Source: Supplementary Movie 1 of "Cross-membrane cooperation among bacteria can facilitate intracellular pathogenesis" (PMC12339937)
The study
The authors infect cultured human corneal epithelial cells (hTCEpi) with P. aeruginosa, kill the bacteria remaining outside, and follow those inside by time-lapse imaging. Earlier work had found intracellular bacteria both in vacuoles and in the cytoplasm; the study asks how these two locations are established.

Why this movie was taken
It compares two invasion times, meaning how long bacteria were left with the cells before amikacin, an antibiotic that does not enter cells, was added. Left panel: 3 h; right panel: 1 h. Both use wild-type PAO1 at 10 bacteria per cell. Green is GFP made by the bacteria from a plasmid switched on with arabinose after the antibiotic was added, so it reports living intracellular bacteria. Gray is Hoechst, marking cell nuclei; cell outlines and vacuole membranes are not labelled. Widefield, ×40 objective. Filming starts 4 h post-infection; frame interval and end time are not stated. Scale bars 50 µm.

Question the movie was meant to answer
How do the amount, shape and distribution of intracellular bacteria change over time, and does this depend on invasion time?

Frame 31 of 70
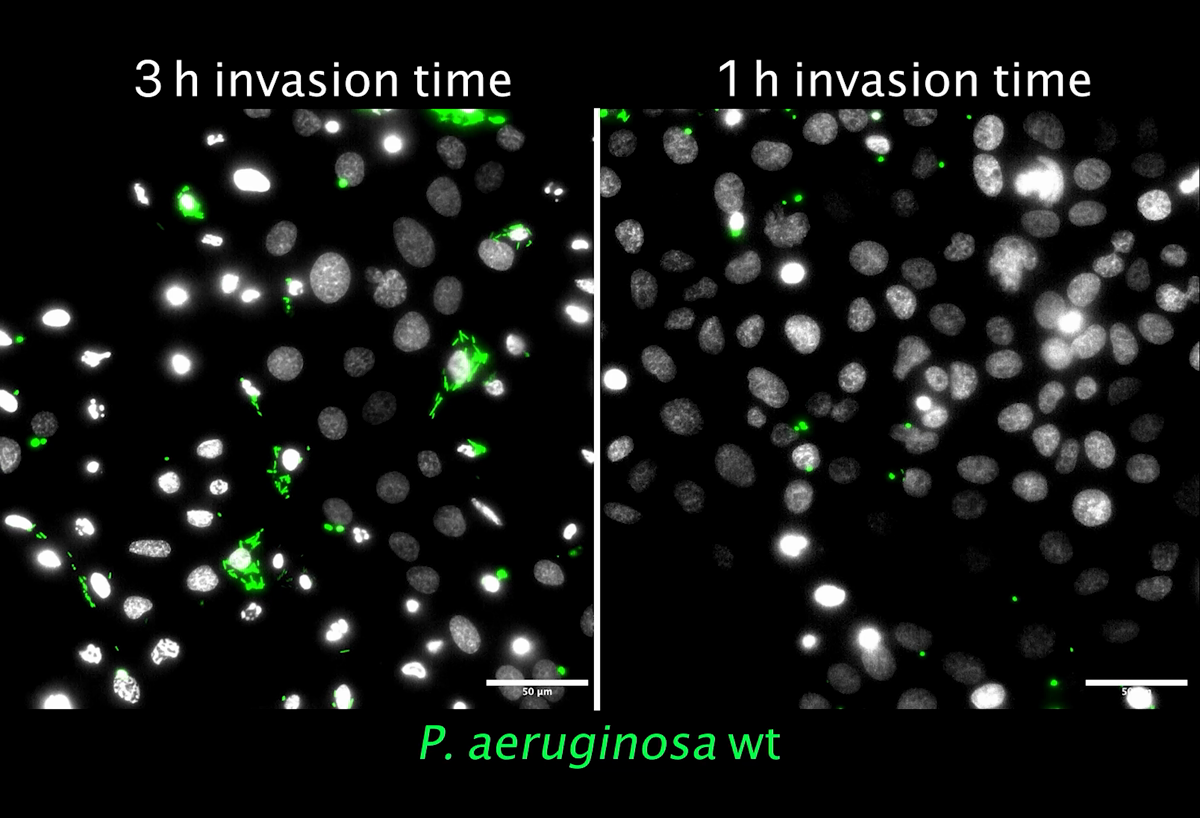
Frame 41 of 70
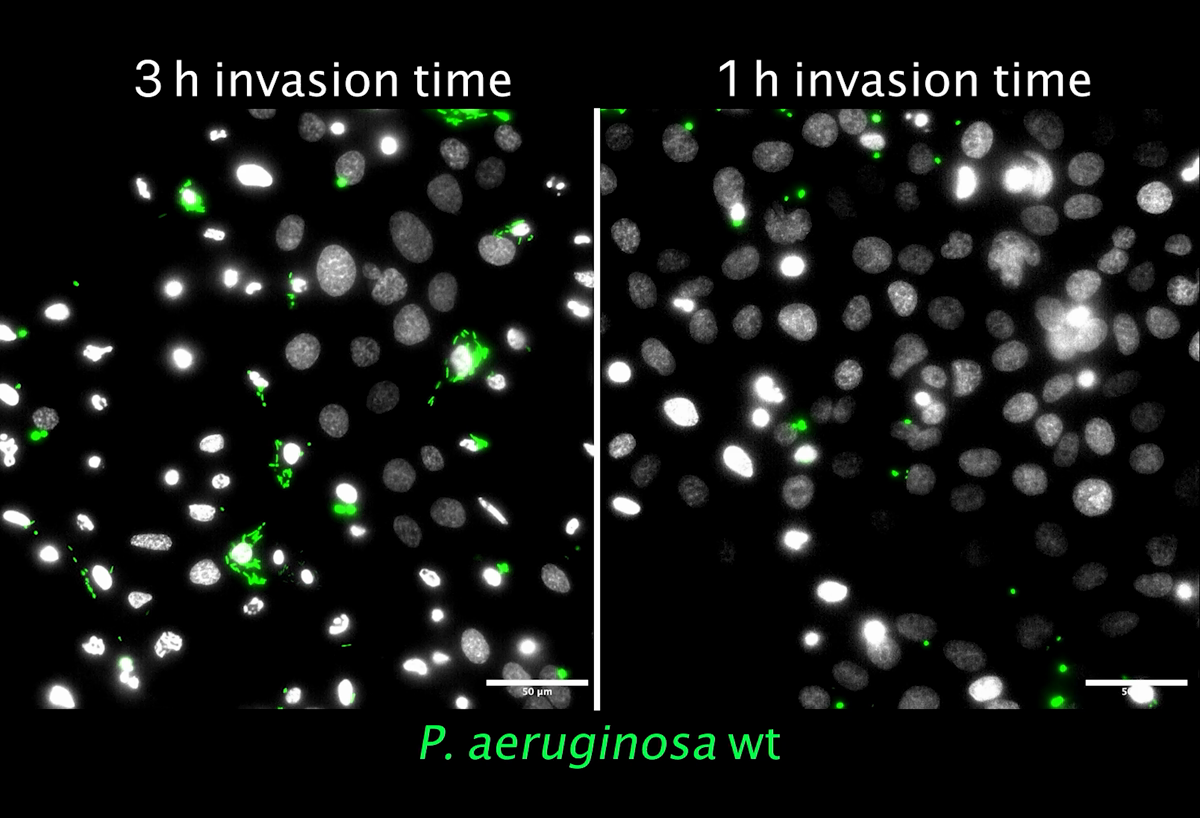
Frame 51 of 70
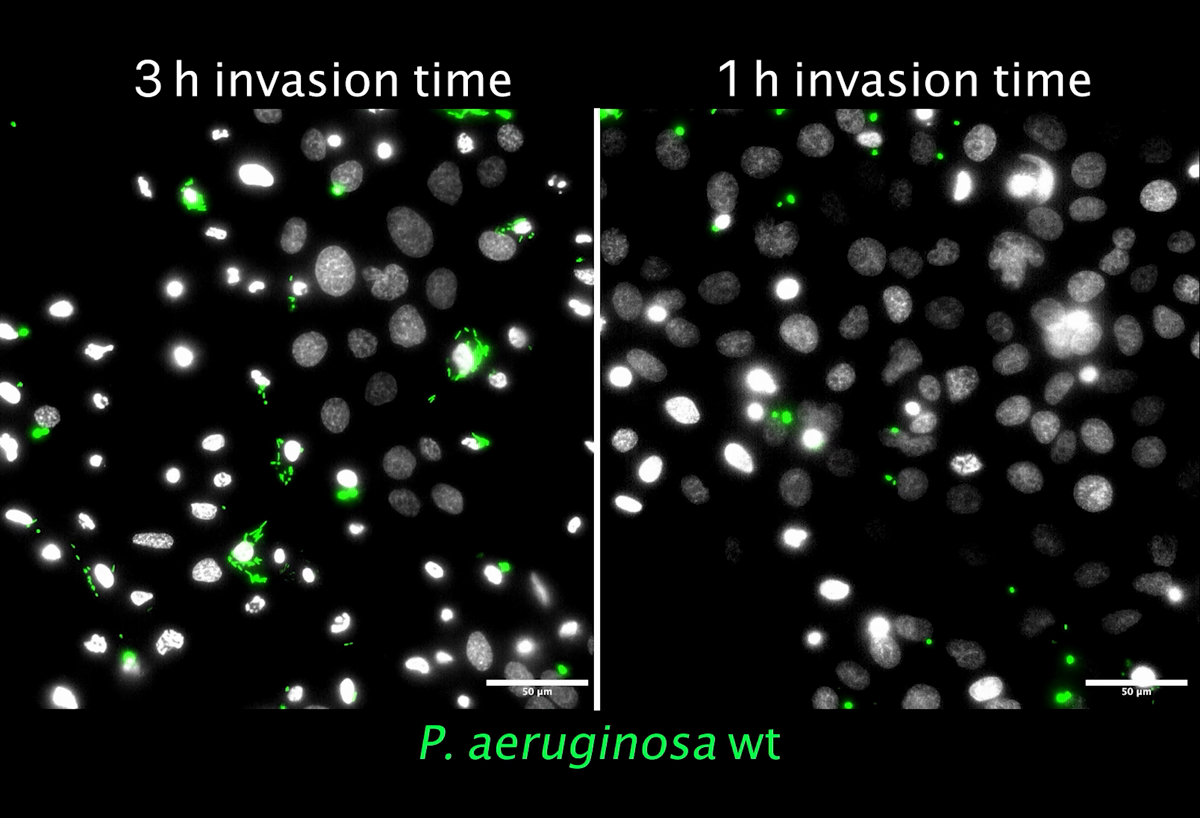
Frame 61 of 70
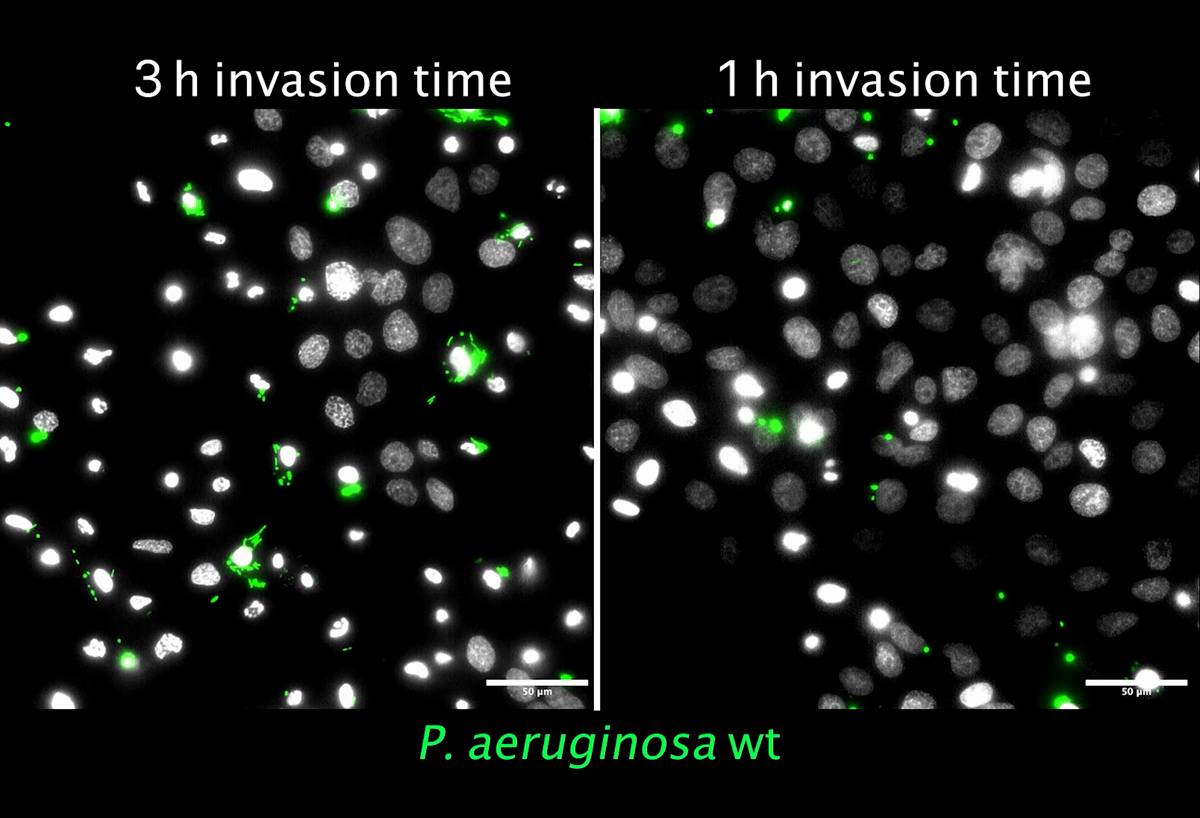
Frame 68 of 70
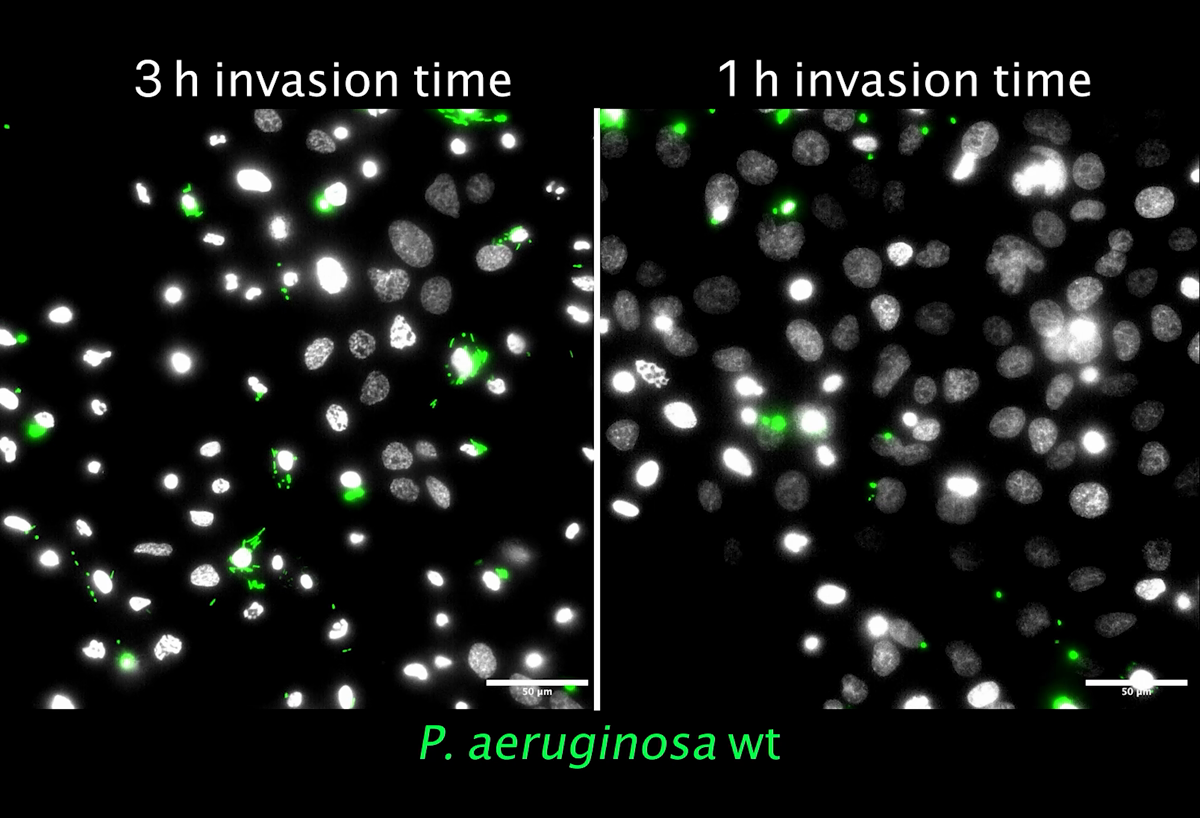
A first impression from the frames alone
Neighbours without visible bacteria die in a growing patch around an infected cell that survives. Seen: between frames 31 and 41 several adjacent nuclei without obvious GFP turn intensely Hoechst-bright. More condense beside them up to frame 68, one of which had its own small focus. The cell with the tight, growing foci sits among them and keeps a dim, uncondensed nucleus. Inference: either a short-range or contact-dependent death signal spares the colonised cell, or the bacteria delay death only in the cell they occupy (ExoS is reported to delay death of invaded corneal cells), or the neighbours hold dark bacteria or took an early toxin dose. Earlier work with conditioned medium argues against a long-lived soluble factor but not against contact or short-lived signals. Scattered deaths elsewhere in the field mean chance clustering is not excluded.

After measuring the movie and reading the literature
Uninfected-looking cells die near one infected cell
In one field of corneal cells infected for one hour, 5 of 12 cells near one surviving infected cell died without bacteria of their own being seen, but the same was not seen around most other infected sites and chance clumping is not excluded.

What cannot be tested comes first. There is one site in one field, no uninfected control, no death dye in the movie, and the only other movie has no time axis. Cause is therefore untested.

The deaths look real. The movie is 21 images repeated to make 70 frames, and the paper's hourly plots from 4 to 24 h fit this. In the 1 h panel five nuclei near or left of a pair of growing green foci turn intensely Hoechst-bright at 14-15 h and stay so. Away from the glow of the foci no green precedes this. A neighbour with its own small focus condenses at 16 h, and two more nearby at 22 h. The dim nucleus touching the foci stays uncondensed to 24 h while the green area grows; that it owns the foci is inferred.

Two parts of the claim fail. The patch does not grow outward: order of death does not follow distance. And the colonised cell is not uniquely spared: 6 of 12 nuclei within 50 um had no recorded death.

Is death centred on the infected cell? There is a local excess: 6 of 12 against 2.1 expected, p=0.019 even for the best of 17 foci. Only 1 of 91 surviving nuclei has as many deaths within 50 um. But the claim concerns neighbours without bacteria; leaving out the one with its own focus gives 5 of 12 and p=0.073, or 0.17-0.23 at other radii. Ten of 17 foci have no death within 50 um, and across the field deaths are no nearer to foci than other nuclei are (p=0.58). Deaths clump against random labels (Knox p=0.017), but their times add no further clustering. Cells with and without green brighten equally often in this panel (3/18 vs 19/80), whereas the same code finds an association in the 3 h panel at all five settings.

The best account is loosely clumped death of unoccupied cells, with one of 17 foci lying in the densest part. Dark bacteria or toxin received before the antibiotic remain possible, as does a short-range signal.

The source paper plots bulk death that exceeds the infected fraction after 1 h invasion, and I found no split by occupancy. An earlier paper with the same cells and method already states that some nonoccupied cells die and that filtered supernatant does not raise death. ExoS is reported to delay death of invaded cells. What remains new is one post-hoc location. The same permutation test over all eight fields per condition, with the PI channel and an uninfected control, would settle it.

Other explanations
1. Neighbours hold dark, dying or out-of-focus bacteria, or took an extracellular toxin dose in the first hour (18%). For: GFP needs live, induced bacteria; widefield misses out-of-plane ones; clumped early exposure would give clumped deaths beside an infected cell. Against: no faint GFP near dying nuclei away from the foci; 13-14 h delay after antibiotic. Not separable here. 2. Contact or short-range signal from the infected cell (13%). For: the local excess (6 of 12; only 1 of 91 surviving nuclei has as many deaths within 50 um). Against: 6 of 12 neighbours live, no distance-time order, 10 of 17 foci have no deaths within 50 um. 3. Infected cell selectively protected, for example by ExoS (9%). For: ExoS delaying lysis of occupied cells is published (abstract). Against: n = 1 cell; 6 nearby nuclei equally survive; the neighbour with its own small focus died; no significant advantage for GFP-positive cells in the panel (3/18 vs 19/80 brightened, p=0.76, too few to exclude a modest effect); the paper holds that vacuolar bacteria have the type III system off. 4. Display, focus or drift artefact, rejected for the brightening itself: only some nuclei in an image change, and they stay bright. Haze after frame 48 does come from an out-of-focus rounded cell.

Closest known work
PMC10597407 (passages opened) is nearest: same hTCEpi cells, PAO1, arabinose-GFP, 3 h invasion, hourly imaging. It states that some nonoccupied cells also died, calls them bystander cells, shows filtered supernatant does not raise death rates, and notes a minority of invaded cells (exsA mutant) alive at 20 h. Same: death of unoccupied cells, survival of some occupied ones. What is left as new: only the location of such deaths beside one focus after 1 h invasion, n = 1, not significant at best-of-foci level once the neighbour with its own focus is removed. PMC8853526 (passages opened; abstract): ExoS delays lysis of invaded cells; no passage on dying neighbours found. PMC13367040 (keyword search inside): nothing relevant. PMC5336308 (abstract only): connexin-dependent signalling to uninfected bystanders, for interleukin-8, not death.

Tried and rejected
Frame duplication: 70 frames are 21 images, so simultaneity at frame 38 is one hourly step. Automated jump detector missed some deaths; replaced by a saturated-component list filtered by eye, not blind. First permutation run lost 4 of 20 deaths in matching; rerun with all 20. My first view that the index cell lies at the side of the patch was wrong for deaths within 50 um: it is among the most death-rich positions in the field, so I dropped that wording. Local density is equal for dying and other nuclei (6 vs 6 within 40 um). More deaths lie on the left (9 of 40 vs 7 of 68); region not tested further. 3 h control first undercounted deaths of GFP-negative cells (0/32); looser settings give up to 5/32 against 12/19, and the association holds at all five settings.

